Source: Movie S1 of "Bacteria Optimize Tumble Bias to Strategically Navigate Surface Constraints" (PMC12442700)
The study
The authors measure how individual Escherichia coli cells switch between two swimming states, run (all flagella turn counterclockwise and form a bundle) and tumble (some flagella turn clockwise and the bundle is disrupted), then release the same cells near a glass surface and track them.

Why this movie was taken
It illustrates the trapping step. One living cell is held by its two poles in two separate optical traps (1064 nm laser); in the experiments this is done about 70 µm from the surfaces. It is described as a typical high-frame-rate video; the view looks like bright-field, in greyscale with no fluorescent marker. Red crosses mark the trap centres, not cell structures. The yellow word at top left is the authors' label for the swimming state. The strain is not stated for this movie; the study uses wild-type HCB1 and a cheY deletion strain carrying an inducible, constitutively active CheY. Single panel. The printed clock runs from 0.00 to 1.50 s over 151 frames, about 0.01 s apart. Scale bar 2 µm.

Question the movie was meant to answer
How do the body and poles of a trapped cell move over time, and how does this relate to the labelled swimming state?

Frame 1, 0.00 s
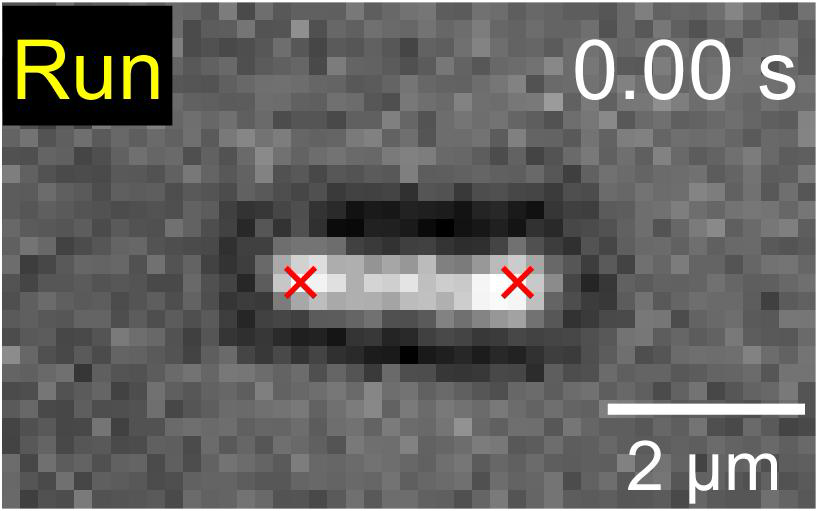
A single E. coli cell is held by its two poles, so its flagella can keep turning without carrying it away. From other work, each flagellum is a helical filament several micrometres long, driven by a proton-powered motor in the envelope. When all motors turn counterclockwise, the filaments wrap into one bundle that pushes the cell, and the body counter-rotates to balance the torque, typically at some tens of hertz or less. CheY, in its active form, binds the motor's switch and favours clockwise rotation; one or more reversed motors can disrupt the bundle and cause a tumble. Whether normal chemotaxis signalling or a constitutively active CheY sets this cell's switching is not stated.

The body is a rod roughly 3 µm long, with a trap centre near each pole. It lies nearly along the line between the traps, with one pole very slightly displaced sideways, which could be a phase of the wobble expected from an off-axis bundle. The filaments are too thin to see here, so the run state comes from the authors' label, and one frame cannot show rotation. The test is whether the poles swing rhythmically during runs and lose that rhythm in tumbles.

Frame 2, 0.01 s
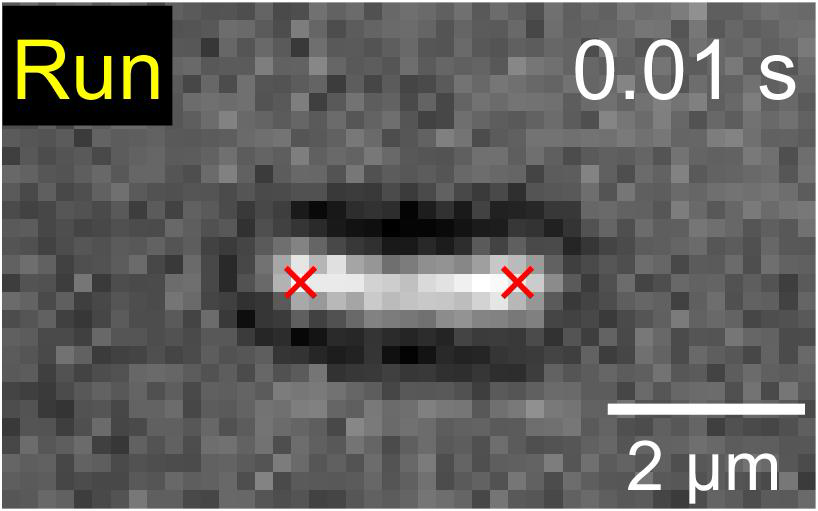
The cell stays in the authors' run state, and within about 10 ms its body shifts slightly while both poles stay close to their trap centres. The middle of the rod now sits about 0.1 µm to one side of the line between the poles, so the body looks faintly bowed where it was slightly tilted before.

A stiff rod is unlikely to bend this quickly. A slightly curved or off-axis body that rolls as it counter-rotates against the flagellar bundle would probably give this change: at 10 to 20 Hz, it would turn by about a tenth to a fifth of a revolution between frames. The change in bow is several times larger than camera noise, and Brownian jostling in the traps would mostly shift or tilt the whole rod instead of bowing it, but two frames cannot establish rotation. If rolling is the cause, the middle should swing to the opposite side and back within several frames.

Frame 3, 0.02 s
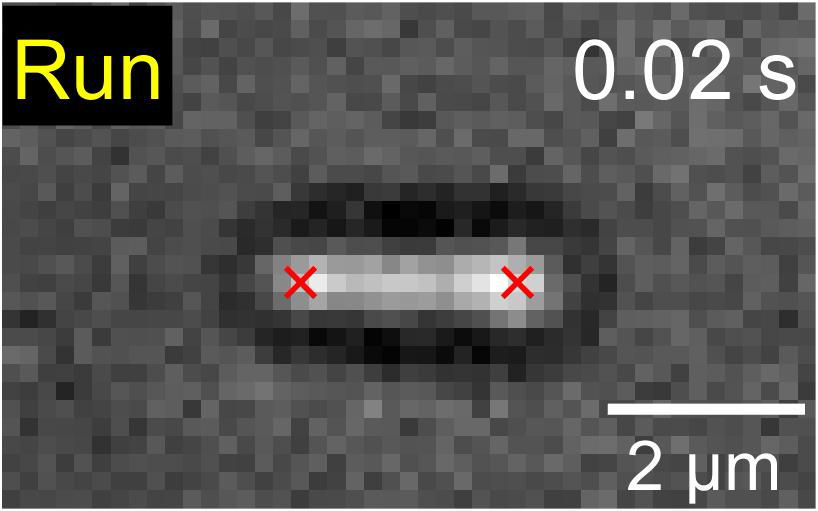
The cell is still in the authors' run state, and its middle has swung back onto the line between the traps, so the rod looks straight again about 10 ms after it looked bowed. Such quick recovery supports the earlier view that the body did not truly bend. If a slightly curved rod is rolling against its flagellar bundle, its curve would now point more toward or away from the viewer, where it hardly shows from the side.

The bright core has also become weaker along the half near one pole while staying strong at the other. Because bright-field contrast depends on focus, one end has probably shifted in depth, as a rolling or wobbling body would do; the dimming is well above camera noise. The middle has not yet crossed to the opposite side, so periodic rotation remains unproven, although a Brownian displacement pulled back by the traps should carry the poles along with the middle.

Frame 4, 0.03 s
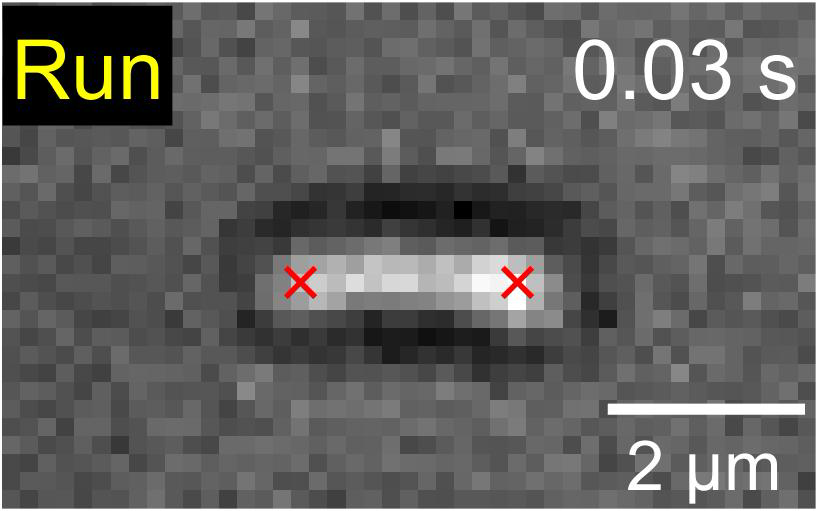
The cell is still in the authors' run state, and its body looks bowed again, now to the side opposite that at 0.01 s: the middle sits about 0.1 µm across the line between the traps, while the poles have shifted slightly the other way. A rigid, slightly curved rod rolling against its flagellar bundle would show this as its curve turns back into the image plane.

The side matters for the rate. Opposite bows mean about half a turn in 20 ms, so roughly 20 to 25 Hz. That is close to the 23 ± 8 Hz reported for free cell bodies (PMC12173490), although one half-turn does not yet show a regular rhythm.

The far end's core stays weaker and has dimmed right beside its trap centre, so the contrast difference has lasted two frames. That makes a tilt in depth more likely than camera noise, but Brownian motion could also tilt the cell.

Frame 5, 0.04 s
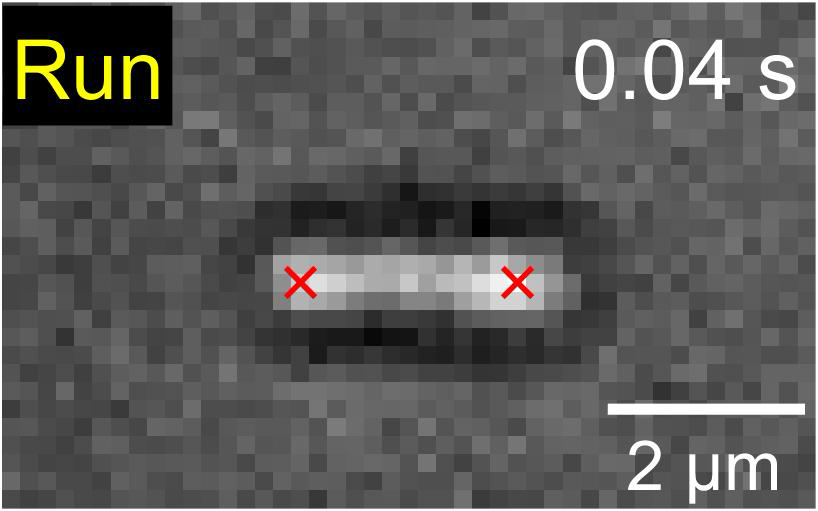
The cell stays in the authors' run state, and its bow is fading again: the middle is now only about half as far from the line between the traps as at 0.03 s, and the pole ends are back near that line. The body has gone from bowed to straight to oppositely bowed to half-bowed at 10 ms steps, as a rigid, slightly curved rod would if it rolled about a fifth of a turn per frame, near 20 Hz. That rate is plausible for counter-rotation against a flagellar bundle, but it rests on less than one full turn.

The weaker pole has brightened beside its trap centre, so both ends now look stronger than the middle. The contrast difference noted at 0.02 and 0.03 s was therefore short-lived, which fits a rolling or wobbling cell better than a lasting tilt. As the curve turns toward the line of sight, the middle would come to a different focus from the poles. The next bow should be opposite to the last.

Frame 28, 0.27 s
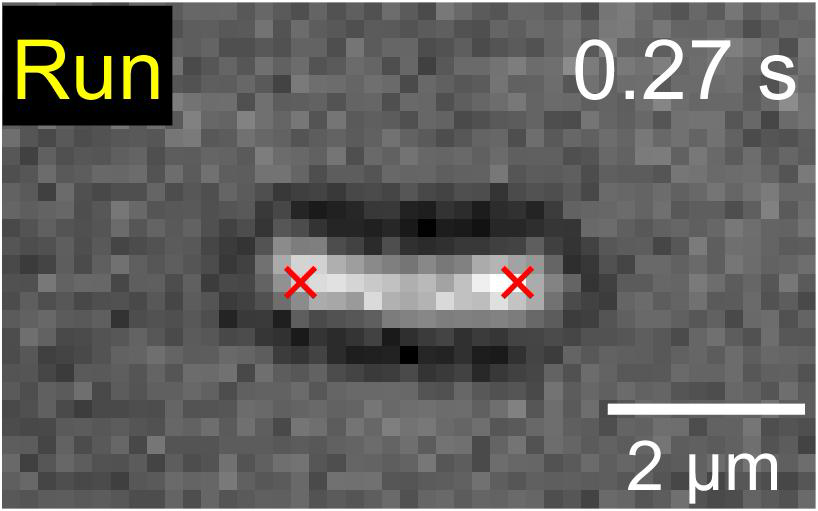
The cell is still running, and its body is rolling steadily about its long axis, as expected if the flagellar bundle's torque is balanced by counter-rotation. Since 0.04 s the middle has swung from side to side without a break, completing about four turns in 0.21 s, or 19 Hz, with each swing reaching about 0.1 µm. The latest half-turn shows the sequence: bowed to one side at 0.24 s, nearly straight, tilted at 0.26 s, and bowed to the opposite side by 0.27 s, with the less bright pole displaced the other way. A rigid, curved rod cannot reverse its bow by sliding or tilting in the image plane.

By a rough estimate, Brownian rolling would turn a body this size only about 10 degrees in 30 ms and would not repeat so regularly, so the motors are the likelier source. Trapped E. coli in other work also show body roll as an oscillation during runs, at about 10 Hz (PMC10739816), and free cells at 23 ± 8 Hz (PMC12173490).

The poles swing unequally, suggesting wobble as well as roll. Nothing here suggests a lost bundle.

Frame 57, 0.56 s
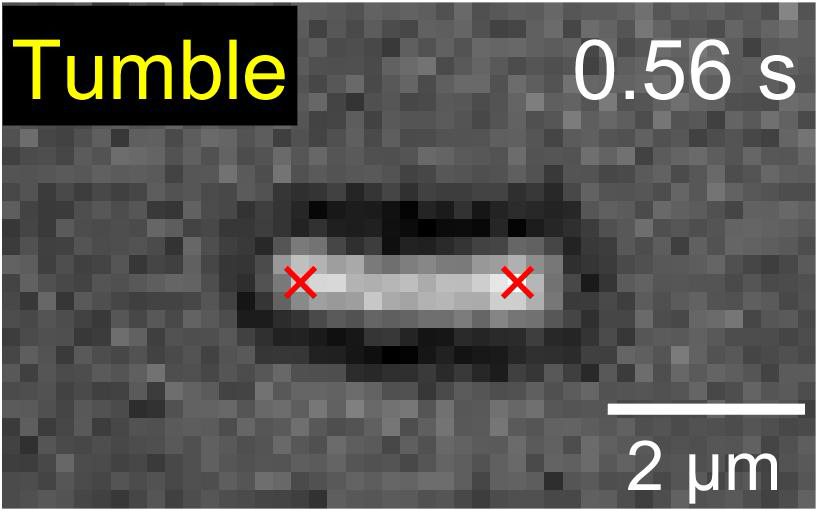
The cell has switched to the authors' tumble state, and its rolling has slowed sharply without stopping. The half-turns, about 30 ms long near 0.30 s, lengthened to about 40 ms or more between 0.33 and 0.44 s. The middle was then bowed fully to one side at 0.46 s and took until about 0.53 s to reach the other side. It has stayed bowed to that side through 0.56 s, by about 0.1 µm, as far as in the run.

Probably one or more motors now turn clockwise and their filaments have left the bundle. The motors need not have stopped: when filaments pull apart or turn in opposite senses, their torques no longer add up along the body axis, so the body has less to counter-rotate against. Both poles stay trapped, so the cell cannot reorient as a free tumbling cell would.

The label changes at 0.50 s, but the rolling was already slow by 0.46 s and declining before that. The bundle may have weakened before the labelled switch, or the label may be assigned from a time window of this same motion, so their agreement is not independent proof. The filaments are unseen. Resumed fast bow reversals in a later run would support this reading.

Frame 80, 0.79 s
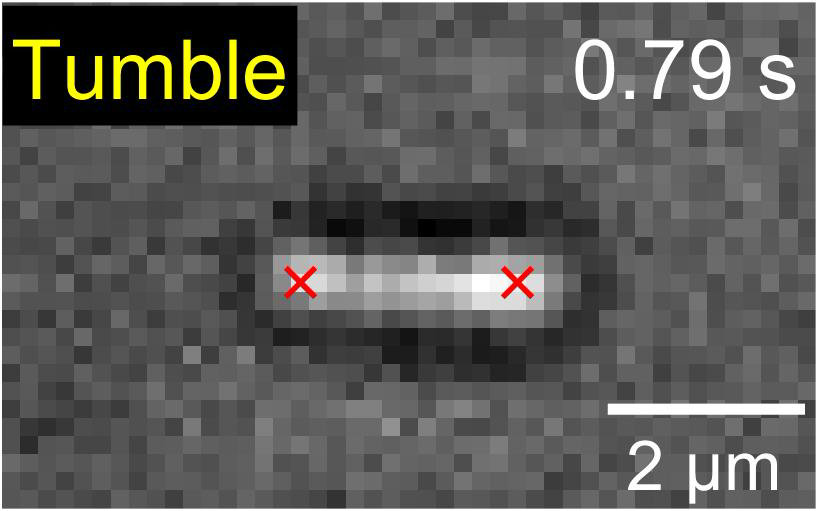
The cell is still in the authors' tumble state, and its body is turning slowly instead of lying still. The bow seen at 0.56 s faded, crossed the line between the traps near 0.62 s, and was fully developed on the opposite side by 0.69 s; it has since faded again, and at 0.79 s the rod is nearly straight. The swing is as wide as in the run, but half a turn now takes about 150 ms, near 3 Hz, some six times slower than the earlier rolling.

That supports the view that the filaments have lost their common torque about the body axis without every motor stopping. Separated filaments, some probably turning clockwise, would leave only a small net twist. By a rough estimate Brownian rolling would turn the body only about 20 to 25 degrees in 150 ms, so some drive probably remains, though a slow rocking of the curve toward and away from the viewer is not excluded. The poles also make smaller, faster shifts of well under 0.1 µm.

The label has not changed since 0.50 s, so the tumble has lasted at least 0.29 s. That is longer than the mean of about 0.14 s for free cells (PMC3329434), but tumble lengths vary widely, so it does not identify the strain.

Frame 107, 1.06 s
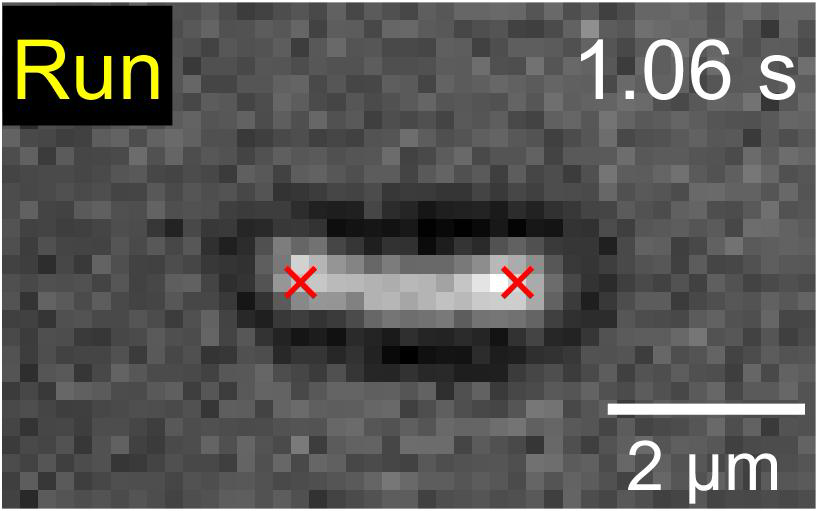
The cell is running again, and its body has regained the fast rolling expected when the flagella work as one bundle. The slow turn of the tumble carried the middle to one side at 0.86 s and to the other by 0.94 s. The label returns to run at 0.95 s, and the next bow reversal, at 0.98 s, takes only about 35 ms. After that the middle is bowed to one side at 1.02 s, to the other at 1.03 and 1.04 s, nearly straight at 1.05 s, and back to the first side at 1.06 s. The pole with the weaker core swings opposite to the middle, as a rigid, curved rod would when turning.

One cycle in about 40 to 50 ms means roughly 20 to 25 Hz, a rise from about 4 Hz within some 0.1 s. The width of the swing hardly changes between the two states; its speed does. This supports linking bundle loss to lost torque on the body.

Near the end of the tumble the clockwise motors probably returned to counterclockwise rotation as active CheY left their switches, letting the filaments rebundle. Neither step is visible, and the label may itself come from this motion.

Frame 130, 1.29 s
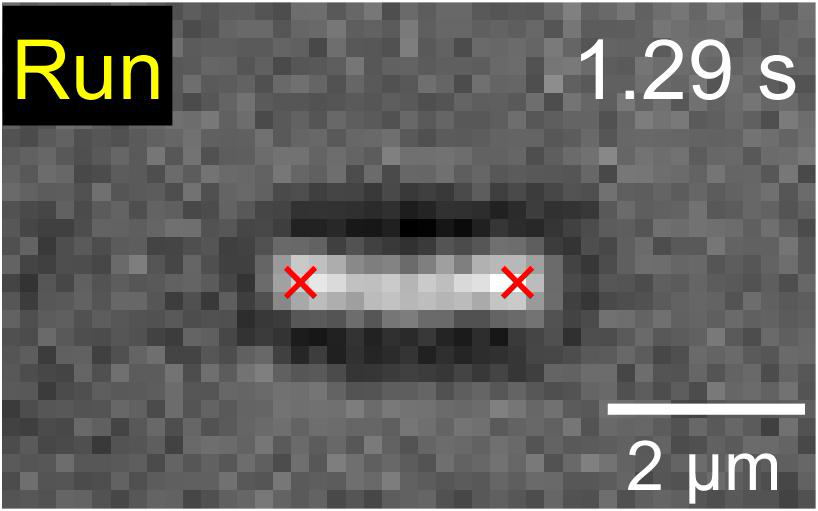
The cell is still in the same run, and its body keeps the ordered rolling expected when one flagellar bundle drives counter-rotation. From 1.05 to 1.27 s the middle swings from side to side without a break, making about five turns at a nearly steady 23 Hz. In the latest turn it bows to one side at 1.26 s and to the other by 1.28 s, and is still on that side at 1.29 s, though less strongly. That half-turn of 20–30 ms agrees with the rest of the stretch.

Between the two bows, at 1.27 s, the rod is tilted rather than straight: one pole has already swung across while the other follows by 1.28 s. A tilt also separated the opposite bows at 0.26 s. My flat, curved rod was therefore too simple; the poles probably trace circles out of step, because the body is slightly twisted or the off-axis bundle adds wobble.

The run label is unbroken since 0.95 s, so this run has lasted at least 0.34 s. The return of fast, regular motion under the run label strengthens the link between a working bundle and rhythmic body movement, though CheY and the filaments remain unseen.

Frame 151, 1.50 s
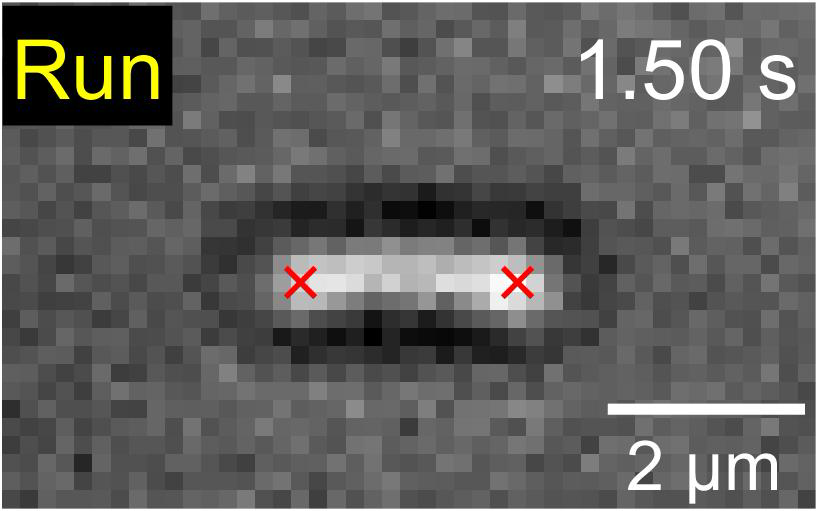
The cell ends the movie in a run, and its body is still rolling as expected if one flagellar bundle drives it, but more slowly. The swings continue without a break from 1.29 s at about 17 to 21 Hz, then drop to about 14 Hz after 1.40 s. The last half-turn shows it: the middle is clearly bowed to one side at 1.46 s, the rod is nearer straight at 1.47 and 1.48 s, and the middle is bowed to the other side at 1.49 and 1.50 s. Bundle torque or filament arrangement may have changed. The first run also slowed before its tumble, but no tumble follows here within the movie.

The brighter pole crosses slightly before the other, and the rod is tilted at 1.47 s, which weakly supports poles circling out of step.

The label has been unbroken since 0.95 s, so this run has lasted at least 0.55 s. Runs show fast, regular bow reversals, whereas the one tumble shows reversals of similar width but several times slower. That fits torque being organised by a bundle and disrupted by clockwise motors, but the filaments remain unseen and the labels may come from the same motion.

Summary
This E. coli cell keeps turning its flagella while two optical traps hold its poles, so its motors show up as body motion instead of travel. In a run, counterclockwise motors are known to gather the filaments into one bundle, and the body counter-rotates to balance the torque. The label gives run from 0.00 s, a single tumble from 0.50 to 0.94 s, then run from 0.95 to 1.50 s.

In the first run the slightly curved body rolled at about 19 Hz, reversing its bow every 25 to 30 ms, then slowed from about 0.3 s onward. Through the tumble it kept reversing its bow just as widely, but at only 3 to 4 Hz. As the run label returned, the rolling recovered to 20–25 Hz within about 0.1 s, held near 23 Hz, and eased to about 14 Hz by the end. Probably active CheY turned some motors clockwise and disrupted the bundle, which re-formed once they switched back. Filaments, motors and CheY are not visible.

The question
The movie answers it for one cell and one tumble. During runs, the middle of the body swings about 0.1 µm to each side at roughly 10–25 Hz, while the pole tips move the opposite way, unequally, around their trap centres. During the tumble the swing is nearly as wide but several times slower, with its extremes at about 0.55, 0.69, 0.86 and 0.94 s. The state therefore shows in the speed and rhythm of the motion, not in its size. One tumble is too short to judge how erratic the slow motion is. In similar trap experiments, runs and tumbles are assigned from this same body motion (PMC3917375, PMC10739816), so the label is probably not independent of it.

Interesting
1. The labelled tumble lasts about 0.45 s, against a mean of about 0.14 s for free cells (PMC3329434). High active CheY, slow rebundling under trapping, or chance could explain it. The duration is fairly certain, the cause is not. Compare many tumbles at different CheY levels and trap powers, with labelled filaments.

2. Roll rate varies within runs. It falls from about 20 to 11–13 Hz by 0.33–0.44 s, and rolling is already slow at 0.46 s, before the tumble label; it also falls from about 23 to 14 Hz late in the second run, where no tumble follows. Filaments leaving the bundle one by one, or changing motor speed, could do this. Confidence in the variation is moderate to high, in the cause low. Record trap-position signals at kilohertz rates while imaging labelled flagella.

3. The body keeps turning in the tumble instead of stopping. The middle's brightness relative to the poles, probably a sign of depth, lags the bow by a similar part of a turn in both states, which suggests slow rolling in the same sense as in the runs. A remaining partial bundle could supply the torque. Confidence is low, since the tumble holds fewer than two turns. Track the roll in three dimensions with labelled filaments, and compare cells whose motors never turn clockwise.

